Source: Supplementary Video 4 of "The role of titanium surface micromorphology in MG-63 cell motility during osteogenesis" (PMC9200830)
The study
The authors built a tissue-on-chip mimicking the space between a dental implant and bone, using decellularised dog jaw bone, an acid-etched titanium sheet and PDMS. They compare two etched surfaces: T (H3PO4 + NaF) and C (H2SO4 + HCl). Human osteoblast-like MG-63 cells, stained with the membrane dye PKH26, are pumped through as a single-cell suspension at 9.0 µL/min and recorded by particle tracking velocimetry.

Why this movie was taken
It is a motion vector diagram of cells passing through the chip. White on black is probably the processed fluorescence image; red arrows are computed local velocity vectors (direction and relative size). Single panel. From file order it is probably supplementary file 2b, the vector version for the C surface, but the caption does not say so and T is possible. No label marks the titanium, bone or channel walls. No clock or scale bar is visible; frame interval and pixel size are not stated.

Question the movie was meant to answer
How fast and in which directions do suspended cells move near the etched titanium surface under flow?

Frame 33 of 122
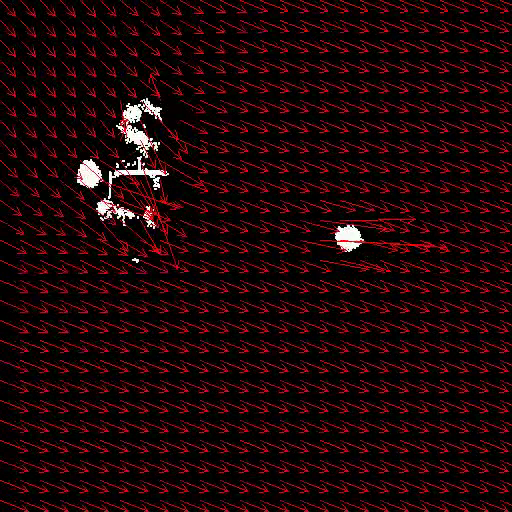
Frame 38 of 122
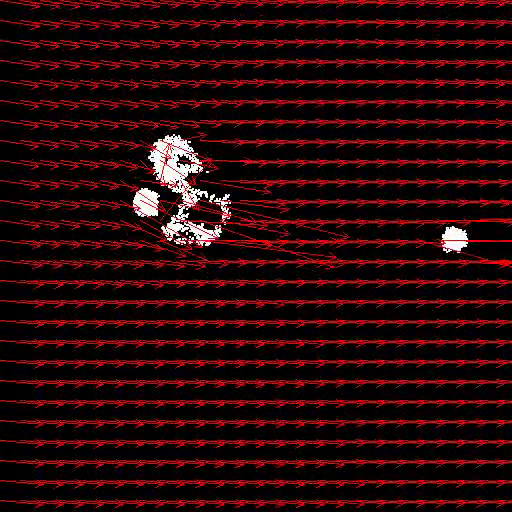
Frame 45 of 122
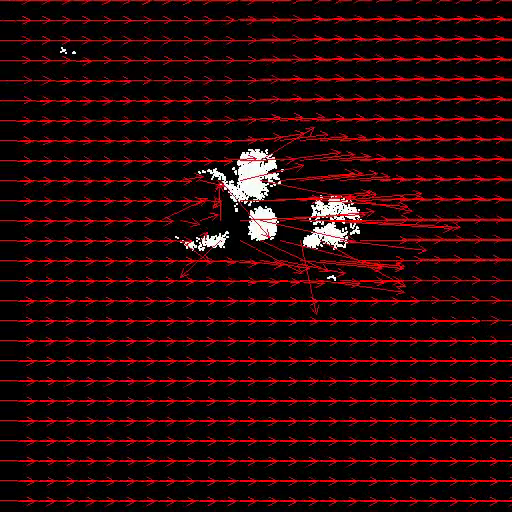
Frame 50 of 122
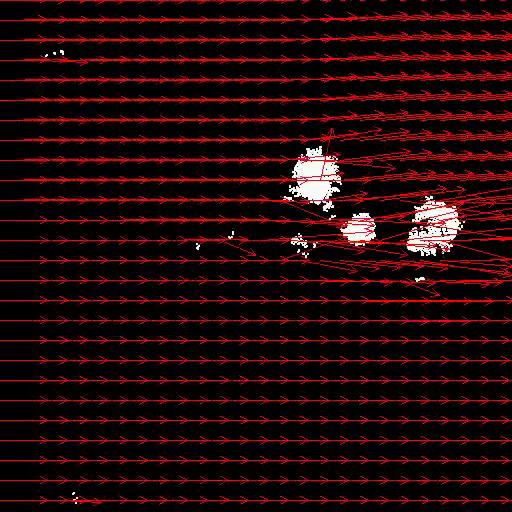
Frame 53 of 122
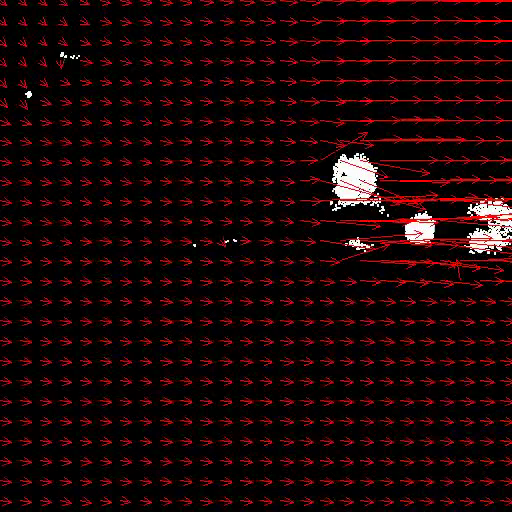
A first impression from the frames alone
Plateau speeds of separate cells fall on one roughly parabolic cross-gap profile, implying an unseen second wall. The notes leave a puzzle: the slow upper body is farther from the solid edge than its faster neighbours. Ordering the level-moving bodies by distance from that edge gives a smooth hump. By rough reading of the sheets, the leader beside the edge moves about a third of a cell diameter per frame. The lone cell of frames 83-96 moves about 0.8. The second cell of frames 28-39 is fastest at about 0.9, and the train of frames 45-56 is slightly slower. The upper body, farthest from the edge, moves only about 0.55. A parabola through the lone cell, the second cell and the upper body, leaving out the leader, reaches zero close to the upper limit of the speckled band. It reaches zero again about nine cell diameters across the gap, where nothing is drawn. No cell is seen beyond that second position in the downstream half. The inference is a nearly two-dimensional pressure-driven stream between two walls, with the slow body close to the opposite one. The cells may thus outline both faces of the implant-bone gap, although only one is visible.

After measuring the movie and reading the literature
Cell speeds hint at the gap's opposite face
Nine of ten cells tracked in one chip's gap between titanium and a facing solid moved fastest mid-gap and slower at its sides, pointing to an opposite face that the arrow movie omits, but a tenth at another depth moved about 17 times more slowly, so the pattern is not flat two-dimensional flow.

In this chip, suspended bone-like cells drift past a titanium edge. The first reader ordered their steady speeds by distance from it, saw a hump, and inferred an unseen second wall in nearly two-dimensional flow.

What went against this comes first. Three cells always fit a parabola. Of ten moving bodies tracked in the raw gap, one breaks the profile: a large out-of-focus ring at y193-223 moves about 17 times more slowly than cells at y229-238. Another ring creeps over the titanium area. The vector movie draws neither. In the T chip, two cells at nearly the same lateral position differ more than twofold. The flow is therefore not two-dimensional. Both bodies carrying the upper fall-off are themselves out of focus; the five defocused tracks alone place the lower zero inside the titanium, and three sharp tracks without the leader place the upper zero at y186.

The hump still stands for the other nine of ten. Speeds are 7.4 px/frame beside the titanium, 18-22 in mid-gap and 13 at the top. Raw tracks the reader had not used fit the same curve, including a later body at y177 that repeats the upper body's speed. The fit reaches zero at y137 and y350 with rms 0.8 px/frame; shuffling speeds among positions does as well in 3% of trials. Four sharp tracks alone give y132 and y351.

A second face is likely on grounds that do not need the fit. The averaged raw movie shows a lit solid ending at y119-127, opposite the titanium edge at y344-347. Cells bend round its corner, and none of the tracks enters it in 200 frames. In T the lit edge is higher, and so is the fitted zero, but six tracks reach that agreement by chance in 8.5% of shuffles, so T agrees in direction only. Using the printed field width, the C gap is about 0.50 mm.

Seen: the speeds, the static edge, the bending paths and the depth-related outliers. Untested: that the solid is bone, that it spans the depth of the flow, and that slow rings lie near floor or ceiling. Depth remains a live rival for part of the hump.

The paper says cells near titanium and bone are slowest and models flow between them, yet its Table 2 finds no significant effect of distance on speed. Parabolic channel flow and depth from defocus are established, and a review warns about tracking out-of-focus cells. What is left is a textbook profile in one recording, and a caution about comparing surfaces from few cells at unmatched positions.

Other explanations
(1) Depth, not lateral position, sets much of the hump. For: 2 of 2 slow upper C bodies are defocused, and slow rings show depth can change speed about 17-fold. Against: the other 3 of 5 defocused bodies are among the fast ones (19.9-22 px/frame), the slowest of the nine is sharp, and 4 sharp C tracks alone give y132 and y351. Not excluded without a focus calibration: 0.25. (2) Curved or diverging flow round the upper corner without a facing wall: the C upper tracks are level and steady over at least 200 px and a lit edge is present, but the T paths curve up again: 0.05. (3) Changing pump rate: two slow C rings act as monitors, one at 0.17-0.28 px/frame, the other at 0.9-1.6 along a changing path, too little for a threefold effect; not monitored in the same way in T: 0.03. (4) Arrow or segmentation artefact: raw centroids give the same speeds: 0.02.

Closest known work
Nearest: PMC9200830 (source, opened): computed flow slow at titanium and bone, facing bone drawn; no measured cross-gap profile and no opposite face marked in the movies. PMC9246883 (opened in passages): defocus-based 3D particle mapping showing a parabolic profile upstream of a channel step; same physics, but calibrated depth, beads and known walls. PMC9099138 (review, opened in passages): only in-focus particles should be tracked and automatic processing takes in out-of-focus ones; same pitfall, blood flow. PMC4557086 (opened, searched words gave no match; abstract only): ring detection for depth. PMC6843142 (abstract only): particle tracking of suspension in circular microchannels. Left as new: only the measured profile, the located opposite face and the depth scatter in these particular movies.

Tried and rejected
Purely two-dimensional profile: rejected by the slow ring at y193-223 (1 of 10) and by 2 T cells at nearly equal y. Leaving the leader out as an exception: the nine-track fit includes it and its lower zero (y350) meets the visible edge (y344-347). T fits in a check mixed in false detections along the titanium edge and were replaced by six hand-picked sharp tracks; a slow seventh at y292, measured at another x range, was restored as a check. T as independent proof: dropped, p 0.085-0.095. Focus split: does not clear the depth rival. Absolute calibration from pump rate: not done, as chip depth and cross-section were not stated in the passages read. Depth from ring size: not possible without a focus calibration.

